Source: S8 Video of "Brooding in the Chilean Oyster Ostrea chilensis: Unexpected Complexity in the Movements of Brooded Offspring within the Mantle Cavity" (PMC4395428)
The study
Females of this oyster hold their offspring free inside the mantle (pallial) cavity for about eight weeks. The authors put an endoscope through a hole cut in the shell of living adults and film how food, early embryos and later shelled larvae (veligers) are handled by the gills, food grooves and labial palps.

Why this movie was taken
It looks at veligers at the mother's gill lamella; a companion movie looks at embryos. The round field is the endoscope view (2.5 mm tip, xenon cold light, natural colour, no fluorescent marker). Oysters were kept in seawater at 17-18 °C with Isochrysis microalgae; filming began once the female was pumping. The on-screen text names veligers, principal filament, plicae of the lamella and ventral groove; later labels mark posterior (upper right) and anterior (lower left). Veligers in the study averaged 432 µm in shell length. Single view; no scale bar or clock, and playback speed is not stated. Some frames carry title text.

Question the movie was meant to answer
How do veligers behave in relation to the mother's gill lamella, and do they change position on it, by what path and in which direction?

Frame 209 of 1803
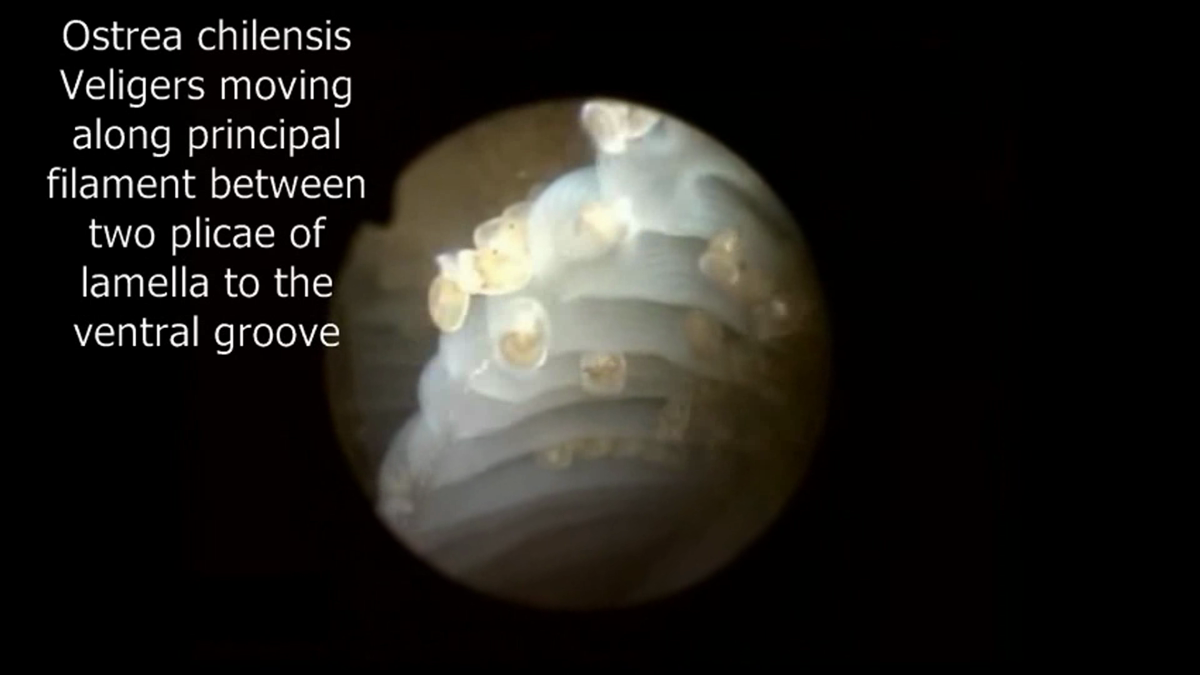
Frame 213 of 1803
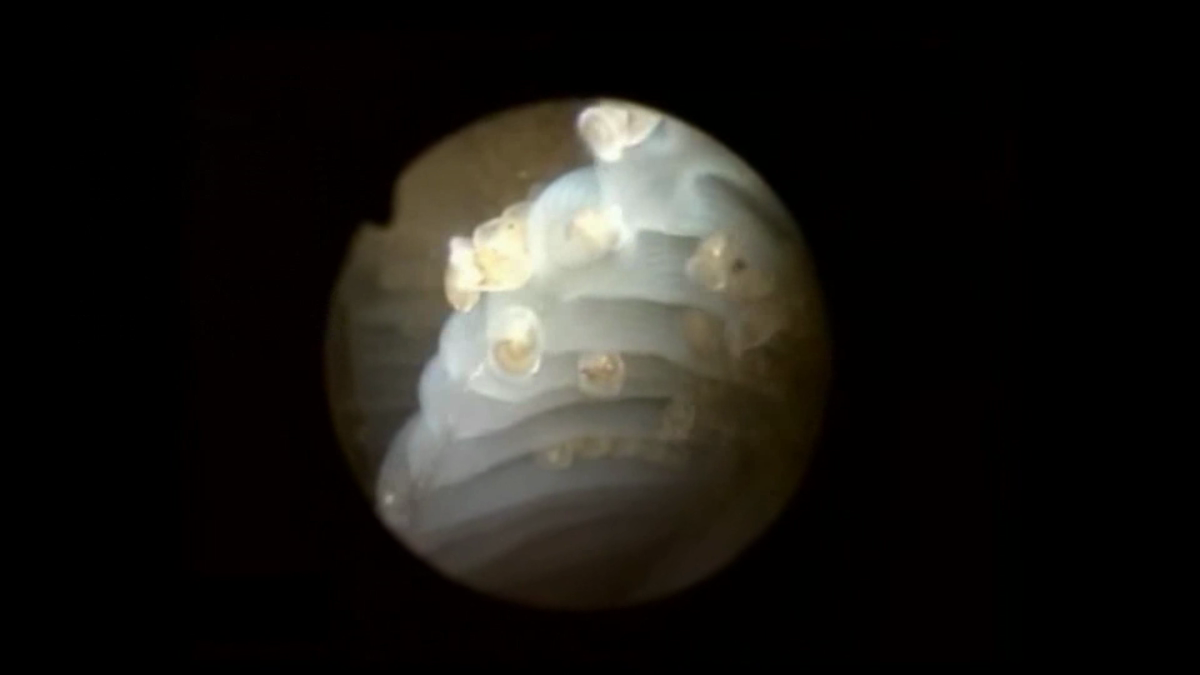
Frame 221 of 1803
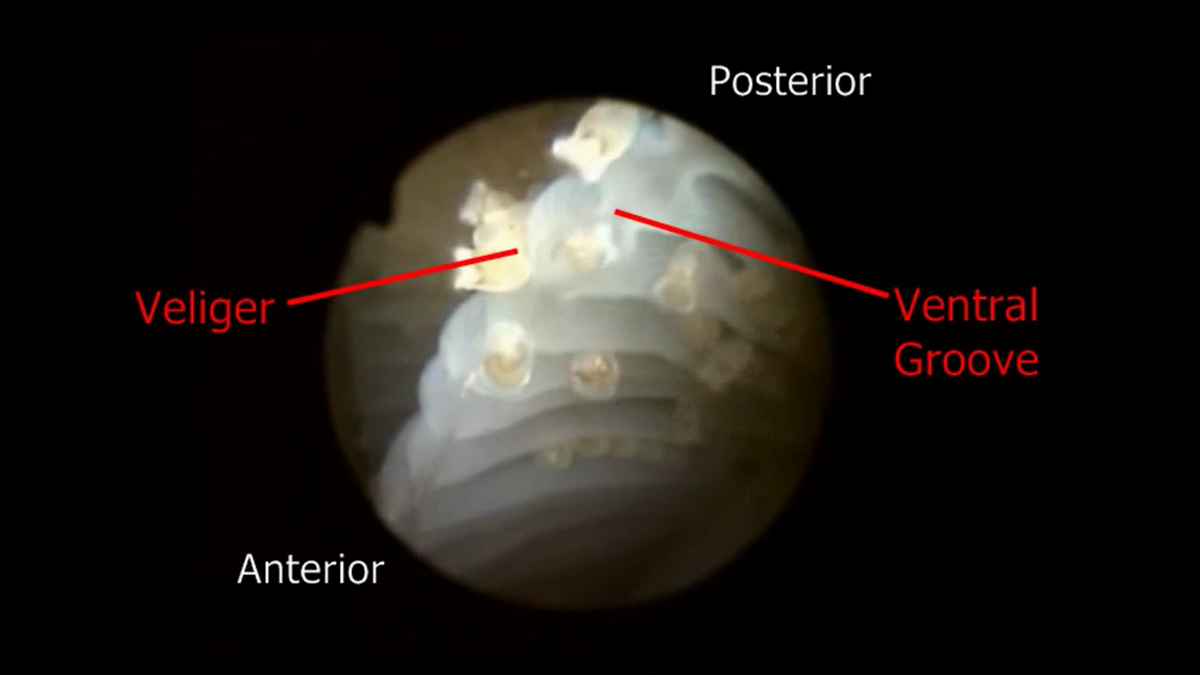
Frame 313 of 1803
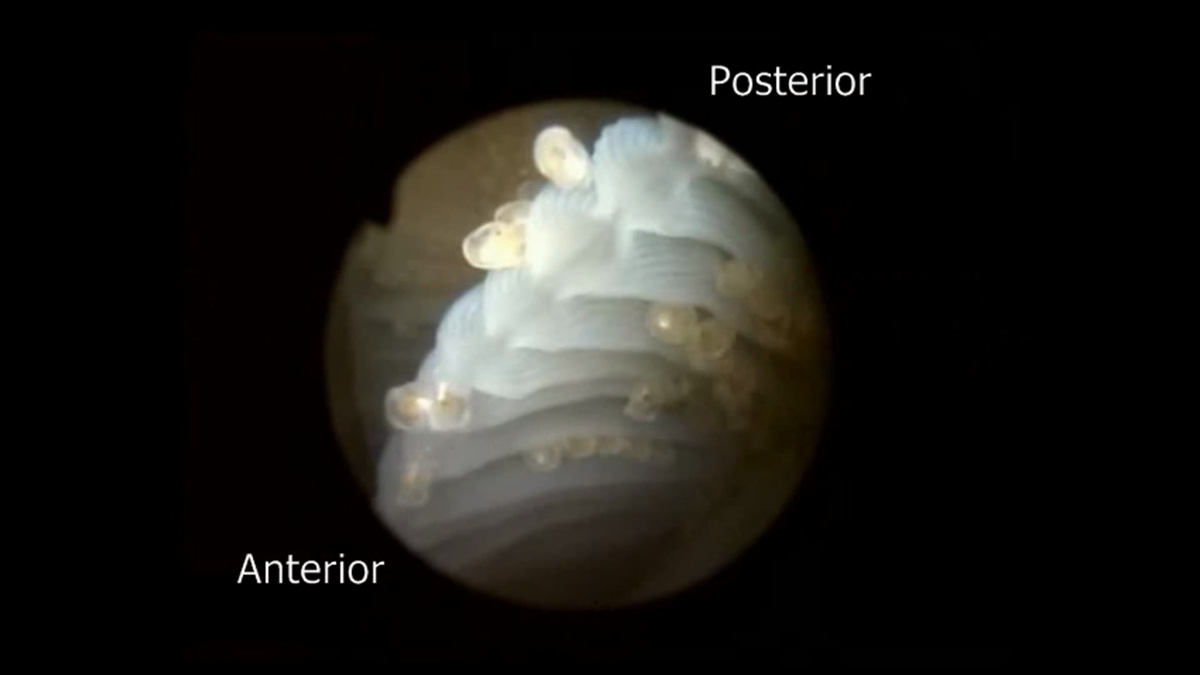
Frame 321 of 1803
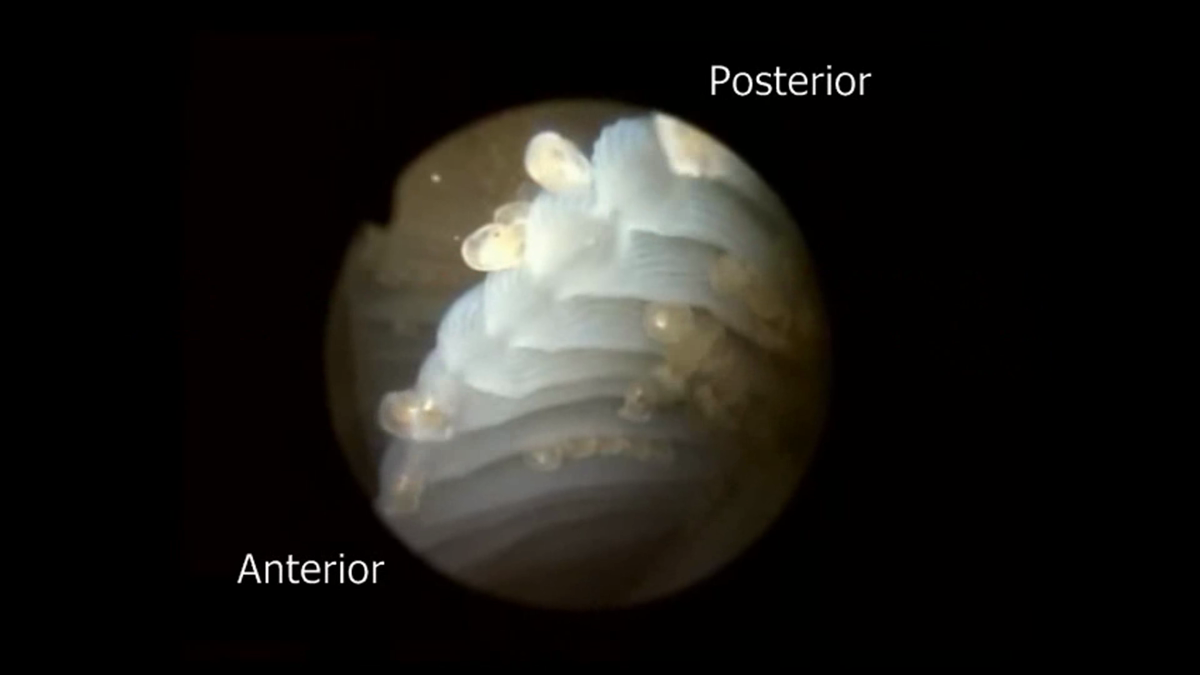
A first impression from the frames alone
Two opposed transport lanes a shell length or so apart, with veligers switching from the anterior lane to the posterior one. Seen: veligers run anteriorly along the groove line, and many that come off the edge then go posteriorly, repeatedly (for example around 585-609, 697-717, 1357-1405 and 1685-1717). Two larvae that had followed bright particles in the groove left it and went posteriorly. Known: captions on companion films name a female counter-current. Inference: the edge may act as an exchange site where larvae are recirculated past the lamella instead of all being delivered to the palps. The title describes only the route to the groove. No larva is seen to complete a loop.

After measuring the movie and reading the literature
Oyster larvae leave groove and drift backward
In one film of a brooding oyster, larvae move forward along the mother's gill-edge groove while others just outside the edge move backward, usually faster, and a few are seen to cross from the first stream to the second.

What could not be tested comes first. Nothing here separates passive flow from swimming, no larva is marked, and the one comparable film opened, S6, shows almost only forward motion at the same edge. The finding therefore rests on one film of one female.

In a brooding Chilean oyster the ventral food groove carries material forward to the palps. The paper says embryos often fall off near it, while veligers mostly stay on and reach the palps, and a maternal counter-current later takes them back.

Within this film, two opposed streams are real. Averaged motion is forward over the groove and backward just outside it, in both takes. After compensation, 6-13% of moving blocks 20-60 px inside the edge go backward, against 66-72% at 80-100 px outside. The boundary is soft: halfway out the split is even. Opposite motion in the same frames cannot be camera drift. The outer stream is about 1.5-3 times as fast by median flow, and 4-5 times for the cleanest tracks. The tracker found 22 backward and 21 forward tracks in the outer zone, the forward ones mostly slow, so the outer zone is not purely backward.

Switching is seen, but less often than first claimed. Of 18 backward events listed by eye, 2 show a forward ride and then a reversal (1349-1373 and 1377-1397). Five leave from the groove line without a clear ride, among them 569-609. Three are blurred larvae sweeping over the lamella near the lens, and eight have no visible groove origin, among them 697-717 and 1685-1717. None of 18 completes a loop; the larva arriving at 1717 came from over the lamella.

The cause is inference. Scaled by the published 226 um/s groove speed, outer larvae move at about 0.4-1.1 mm/s, overlapping the published veliger counter-current of 669 +/- 403. A ventral part of that current could peel off larvae that overhang the groove. But the paper draws the current centrally (Fig 1), S10 shows it in the inner crease, and small specks show no backward bias, though that test lacks a positive control outside the edge. Swimming or an ordinary inhalant eddy remain open.

The paper already has the counter-current and two-way traffic dorsally. Neither its text as read nor Figs 1, 7, 9 and 11 describe veligers changing direction at the ventral edge; Figs 2-6, 8 and 10 were not opened. What is left as new is this location, shown in 2 clear cases. It fits 'most remained in contact'. The proposed exchange site with recirculation is a hypothesis.

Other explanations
1. Ordinary inhalant, eddy or mantle-side current, not brood-specific (about 25%). For: the lane is outside the gill and some larvae sweep over the lamella and across the edge. Against: the paper's inhalant flow is directed toward the VFG, which alone does not give a posterior line. Mantle tracts not examined.
2. Larval swimming with the velum out (about 20%). For: many outside larvae look square-ended; specks give no evidence of passive posterior flow (460 posterior, 438 anterior; controls near equal). Against: a shared direction across larvae of different posture. No killed larvae or beads.
3. Endoscope or shell-hole disturbance (about 5%). Not excluded; S6, same kind of view, shows little of it.
4. Drift, splice or false direction: rejected. The true gap in depth cannot be measured in one view.

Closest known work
PMC4395428 (opened; source paper): same anterior groove transport and posterior counter-current, and simultaneous two-way traffic dorsally (S11). What is left as new: veligers leaving at the ventral free edge and going posteriorly there, in one film, with 2 clear reversals. It is compatible with the paper's 'most remained'. PMC5825078 (abstract in a check only, not opened): endoscopic particle transport in other bivalves, no brooded larvae. Four searches returned no other open paper on larval movement in an oyster mantle cavity; earlier O. chilensis work (source's ref 16) was not available.

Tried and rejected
Strict global-motion filter lost most pairs, replaced by median subtraction. Speck cross-correlation: static residue dominates; the groove control moved about 7 px per axis per 4 frames. Speck triplets: 0.497 posterior, null 0.46-0.52. Strict speck pairs: 460 posterior, 438 anterior; lag 2 433 against 463. The specks have no positive control outside the edge, so this null is weak. Closed loop at 1405-1417 and 1713-1725: none shown. Fraction of groove riders that leave: not computed, occlusion and merging. First load ran out of memory. Corrected on recheck: the tracker threshold is a net move over 40 px, not distance from the edge; 569-609 is not a proven groove ride.

